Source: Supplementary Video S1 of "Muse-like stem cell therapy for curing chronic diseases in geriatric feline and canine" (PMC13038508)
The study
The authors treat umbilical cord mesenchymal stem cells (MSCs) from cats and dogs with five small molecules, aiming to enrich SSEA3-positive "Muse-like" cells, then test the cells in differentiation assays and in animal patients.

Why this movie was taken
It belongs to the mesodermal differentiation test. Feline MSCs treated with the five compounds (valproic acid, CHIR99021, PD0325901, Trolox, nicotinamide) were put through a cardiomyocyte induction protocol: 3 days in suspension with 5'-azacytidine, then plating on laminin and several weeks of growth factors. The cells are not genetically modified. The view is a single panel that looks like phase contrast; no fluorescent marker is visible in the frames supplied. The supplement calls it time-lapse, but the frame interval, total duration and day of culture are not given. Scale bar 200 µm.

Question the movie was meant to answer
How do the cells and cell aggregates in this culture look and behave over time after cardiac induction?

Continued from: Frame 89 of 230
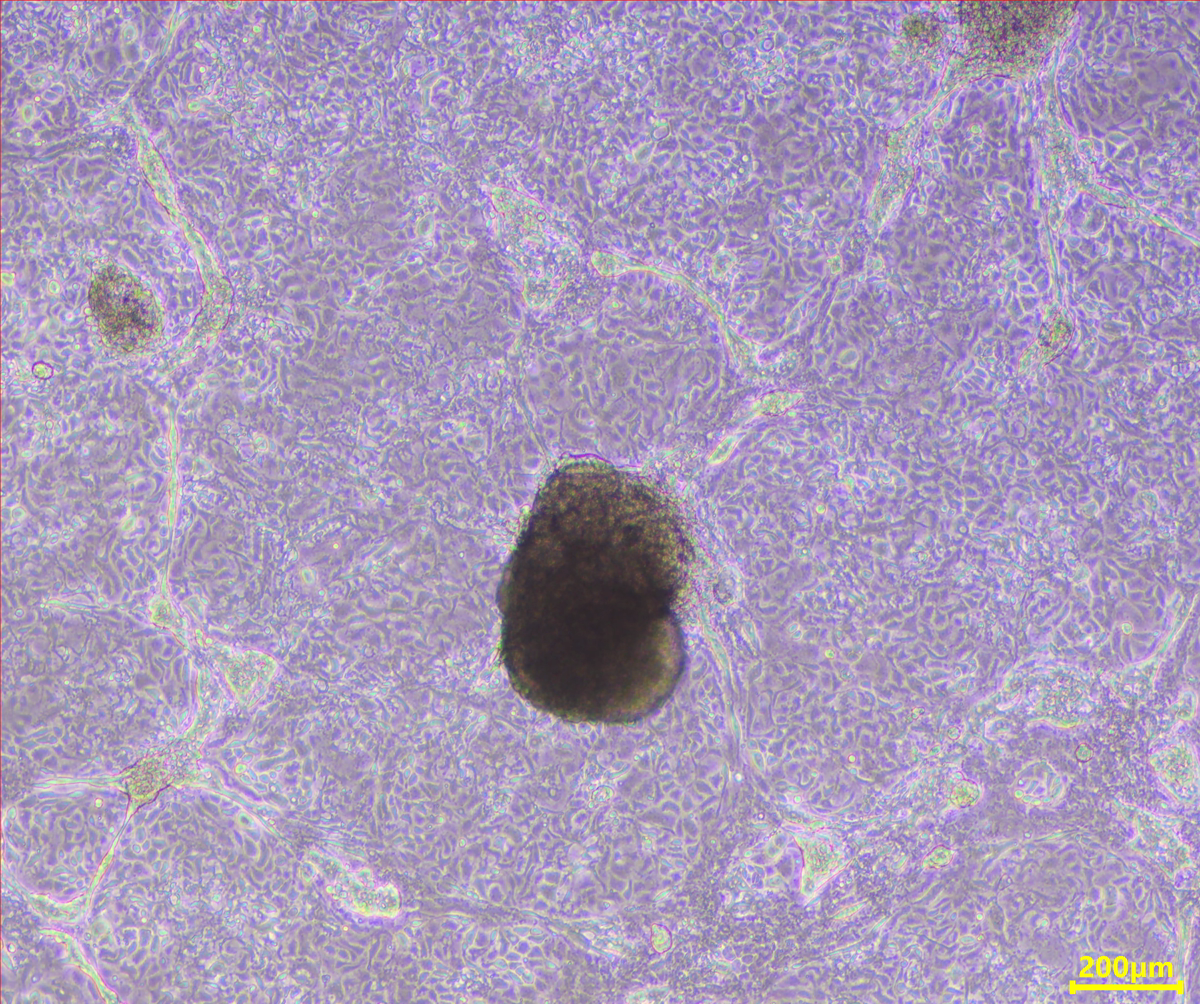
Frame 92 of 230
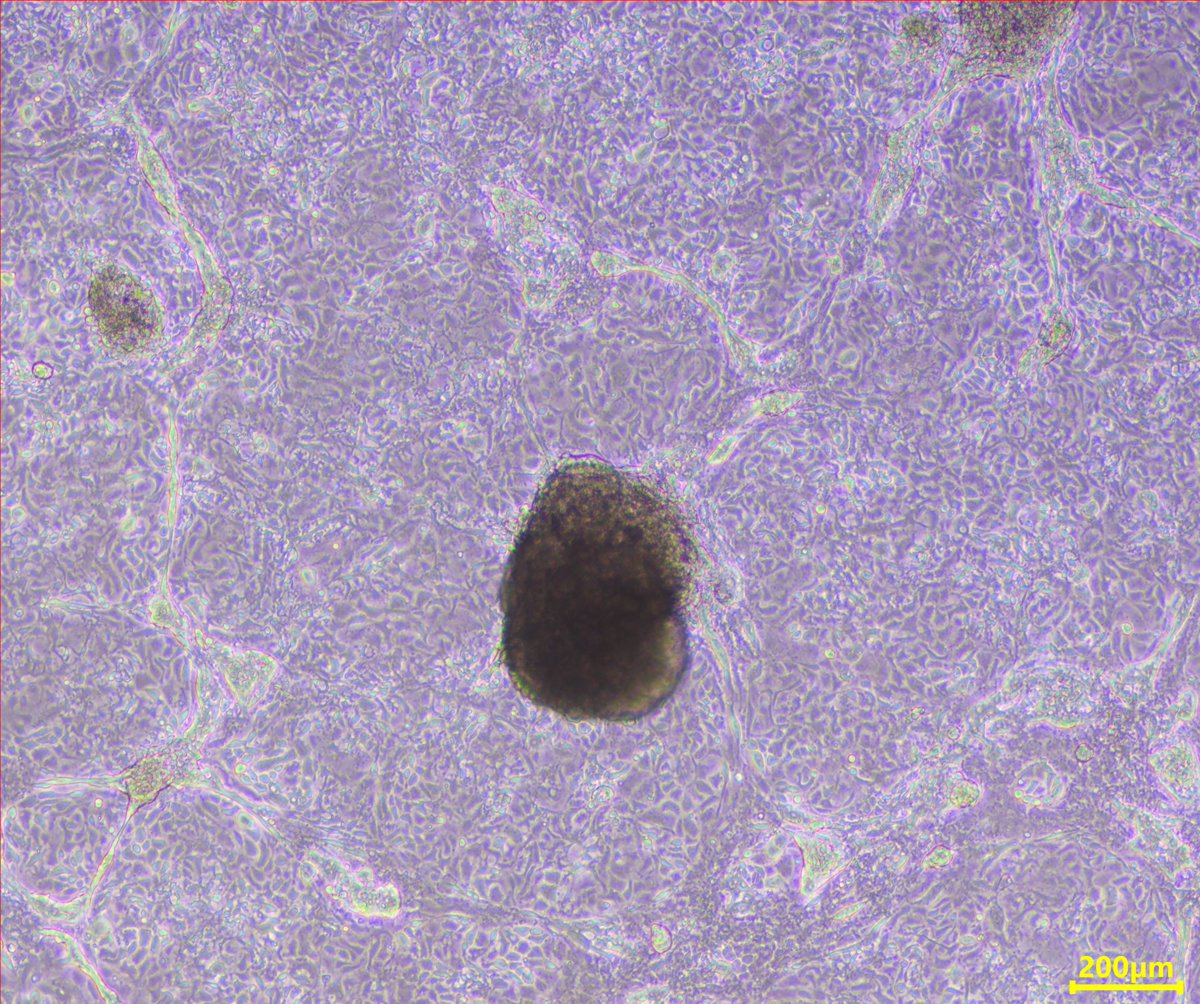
The main aggregate is now in the fast part of its relaxation, reversing the shape changes of its contraction. The release under way at frame 89 speeds up: over three steps the notch opens by roughly 10 µm, the pale flank lobe moves back outward by about 5 to 8 µm, the smooth end draws back by about 6 µm, and the bulge on the opposite shoulder subsides. The lobe darkens and the mottling shifts through the granular end, so cells are probably sliding back into the light path. Cells beside the notch move back with it by about 1 µm; the cords and second aggregate are already close to rest.

A passive slip has no reason to run backward, so this partial return makes it much less likely. If these are cardiomyocytes, calcium would be pumped back into the sarcoplasmic reticulum and out of the cell, cross-bridges would detach, and stretched matrix and neighbouring cells would recoil. Other contractile cells also relax, though, and the aggregate has not yet regained its resting shape. A full return followed by a similar second cycle would better support beating.

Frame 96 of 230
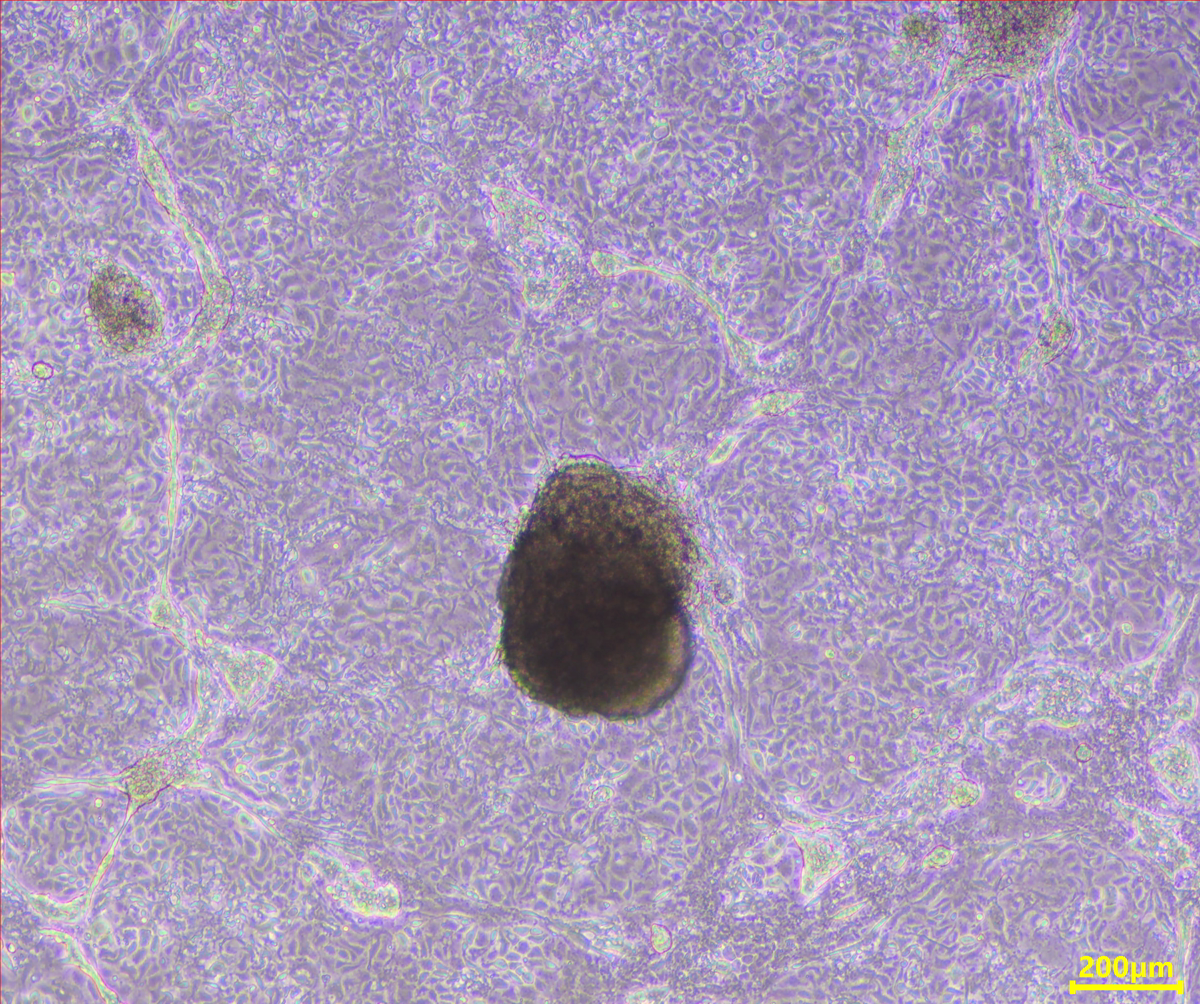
The main aggregate completes most of its relaxation, which is spread over more frames than the abrupt shortening at frames 75 to 76. The notch fills by a further 8 µm or so, the pale flank lobe moves outward by about 2 to 4 µm and the smooth end retracts by about 7 µm. Widening across the body as its length shrinks is the reverse of the earlier squeeze. The lobe's translucent area narrows to a rim, so cells are probably sliding back into the light path, while the mottling in the granular end returns toward its resting pattern.

A fast rise and gradual release fit a muscle-like cycle: in cardiomyocytes, release would be paced by calcium removal and cross-bridge detachment, with stretched matrix supplying the recoil. The aggregate has now regained about four-fifths of its resting shape, so one cycle is nearly complete. The cells dragged toward the notch are almost back in place, as expected if elastic attachments carried the load. The cords and second aggregate remain near rest. Rhythm still requires a second contraction.

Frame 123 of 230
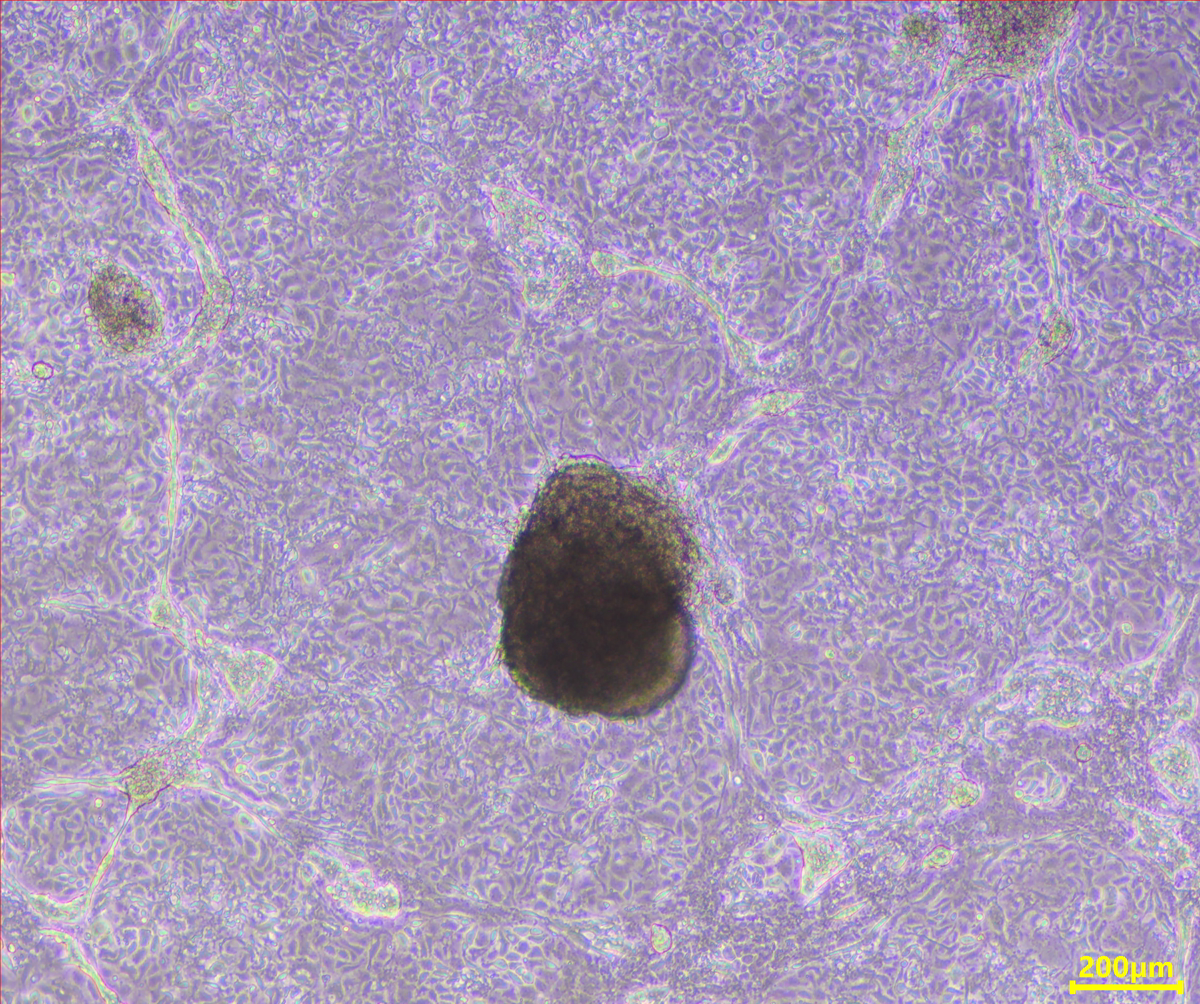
The aggregate finishes relaxing and then comes slowly to rest. The notch recovers by about 4 µm over the interval, more than a third of it in the first five frames and the rest ever more slowly; the flank lobe and smooth end each ease back by only 1 to 3 µm. No second contraction appears, and the second aggregate, cords and sheet stay at rest.

A fast release with a small, slow tail fits stretched matrix and cell contacts recoiling viscoelastically as active force fades. If these are cardiomyocytes, this would be a diastole-like pause, with cytosolic calcium low until a pacemaker-like cell or group depolarizes again.

The tail has the same pattern and direction as the settling over the first 25 frames. The aggregate's shape at frame 1 is closest to its shape at about frames 94 to 95, so an earlier contraction probably began some 93 frames before this one. That would make this the second beat of a series, although the earlier one is inferred from its ending alone and rhythm is still unproven.

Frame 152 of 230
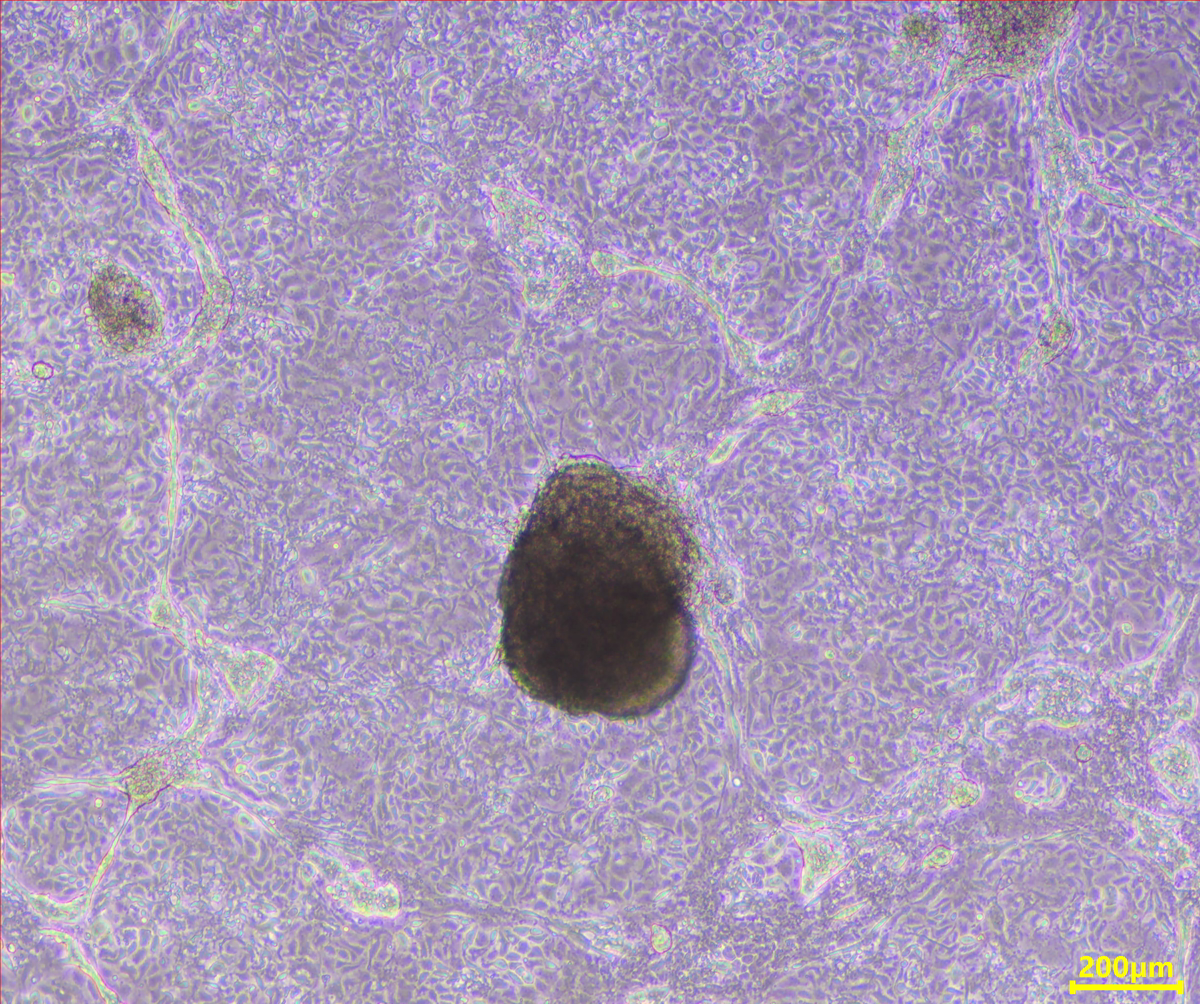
The main aggregate stays at rest, and so does the whole network: the second aggregate, the cords and junctions that twitched with it, the small clump and the flat sheet show no contraction. The notch settles outward by only about 2 µm more, the end of its slow recoil.

The pause has now lasted roughly 50 frames, more than twice the length of the whole contraction and main relaxation. If these are cardiomyocytes, such a long rest would suit a slow pacemaker, whose membrane drifts gradually toward threshold, but neither voltage nor calcium is visible here. The shared silence fits sites that all wait for one trigger, rather than several independent pacemakers that would fire out of step.

The stillness does give a test. If an earlier contraction began about 93 frames before the one at frame 75, a regular rhythm would put the next one near frame 168. A similar squeeze around then would support automatic beating; continued rest would point to irregular activity.

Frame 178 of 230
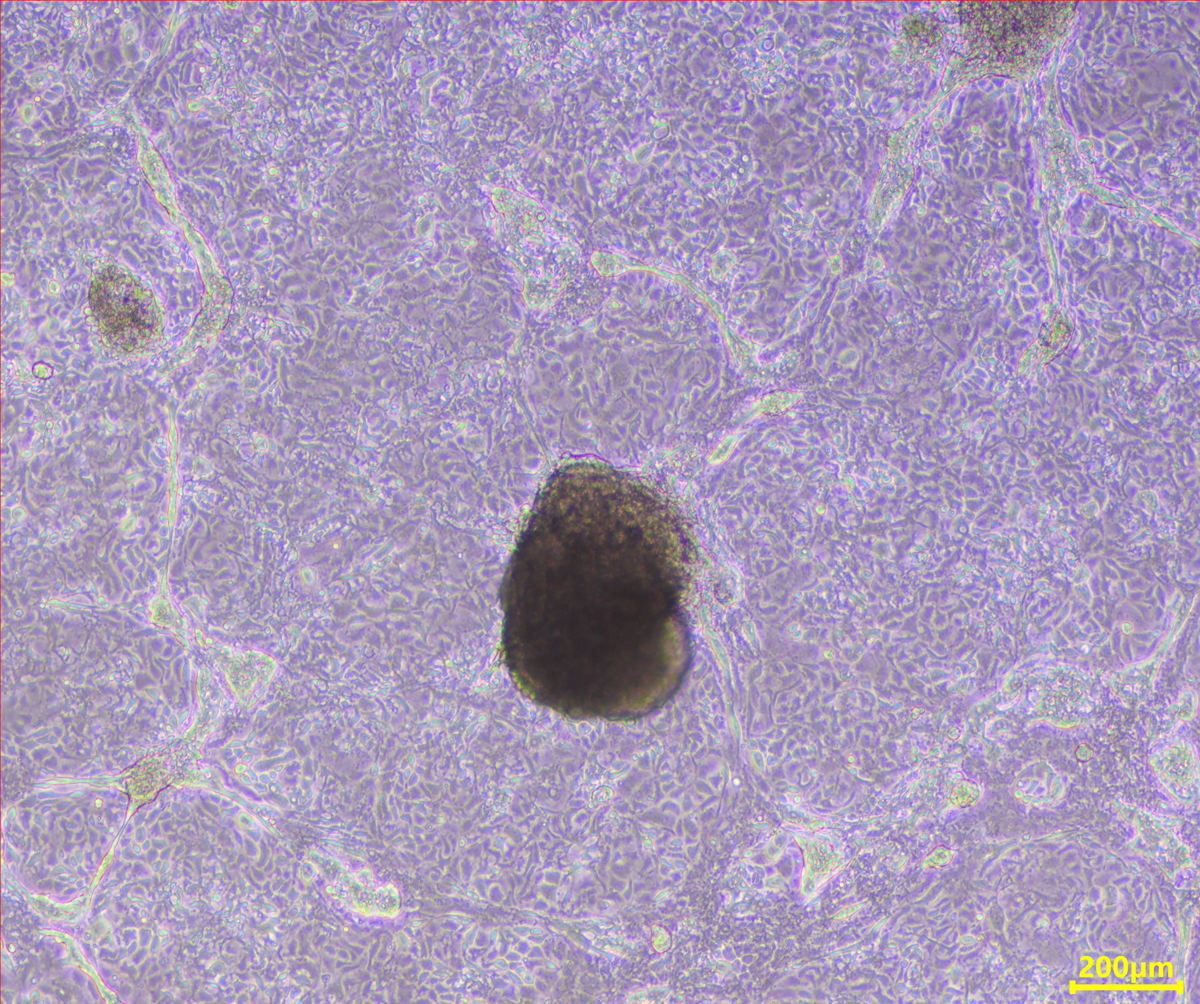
The main aggregate contracts a second time, and the squeeze repeats the first. It holds its resting shape through frame 176, then over two steps the notch above the flank lobe draws in by roughly 12 µm, the lobe by up to about 4 µm and the upper part of the opposite flank by about 4 µm, while the smooth end pushes out by about 8 µm. The mottling in the granular end rearranges. Cells beside the notch are again pulled toward it by about 1 µm, and the cord near the granular end just begins to shift; the second aggregate is still at rest.

The same cells therefore seem to be pulling along the same paths. This onset comes 102 frames after the one at frame 75, about nine frames later than the inferred earlier interval predicted, which supports recurrent, probably spontaneous activity whose rhythm may not be exact. If these are cardiomyocytes, pacemaker-like cells probably reached threshold and gap junctions spread the signal. Only one interval is measured directly, however, and other spontaneously active muscle, such as smooth muscle, could also do this.

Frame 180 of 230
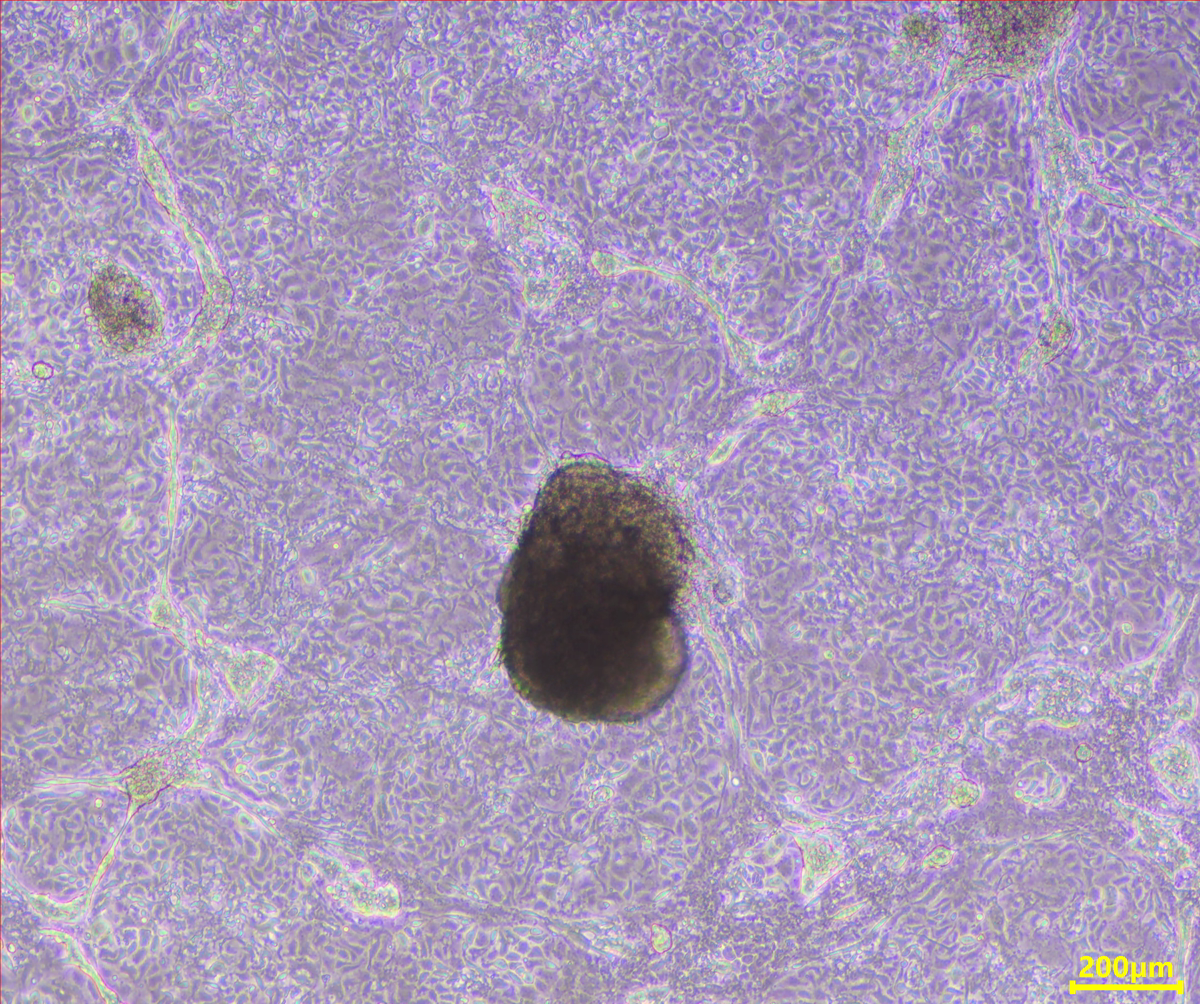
The second contraction spreads beyond the main aggregate, as the first did. Cord junctions start to shift at frames 179 to 180, and the second aggregate just begins to draw in at 180, three frames after the main one; in the first beat it lagged by two. The main aggregate again leads, so it, or tissue linked to it, probably lies nearer the trigger, although a source outside the field cannot be excluded.

Meanwhile the main aggregate keeps shortening and reproduces the lopsided shape of its first contraction. The notch cuts in by roughly 10 µm more, the flank lobe by 5 to 8 µm and the smooth end outward by about 6 µm. The lower part of the opposite shoulder bulges by several micrometres, as before, while cells deep inside shift with the mottling. Shortening builds a little more gradually than the first time, though a skipped frame near frame 76 could create that difference.

Inward pull at the notch with bulging opposite suggests that the strongest contractile cells lie in a fixed place near the notch. Stable gap-junction coupling and aligned sarcomeres would give such a repeatable pattern, though neither is visible and smooth muscle could do the same. Relaxation has not begun.

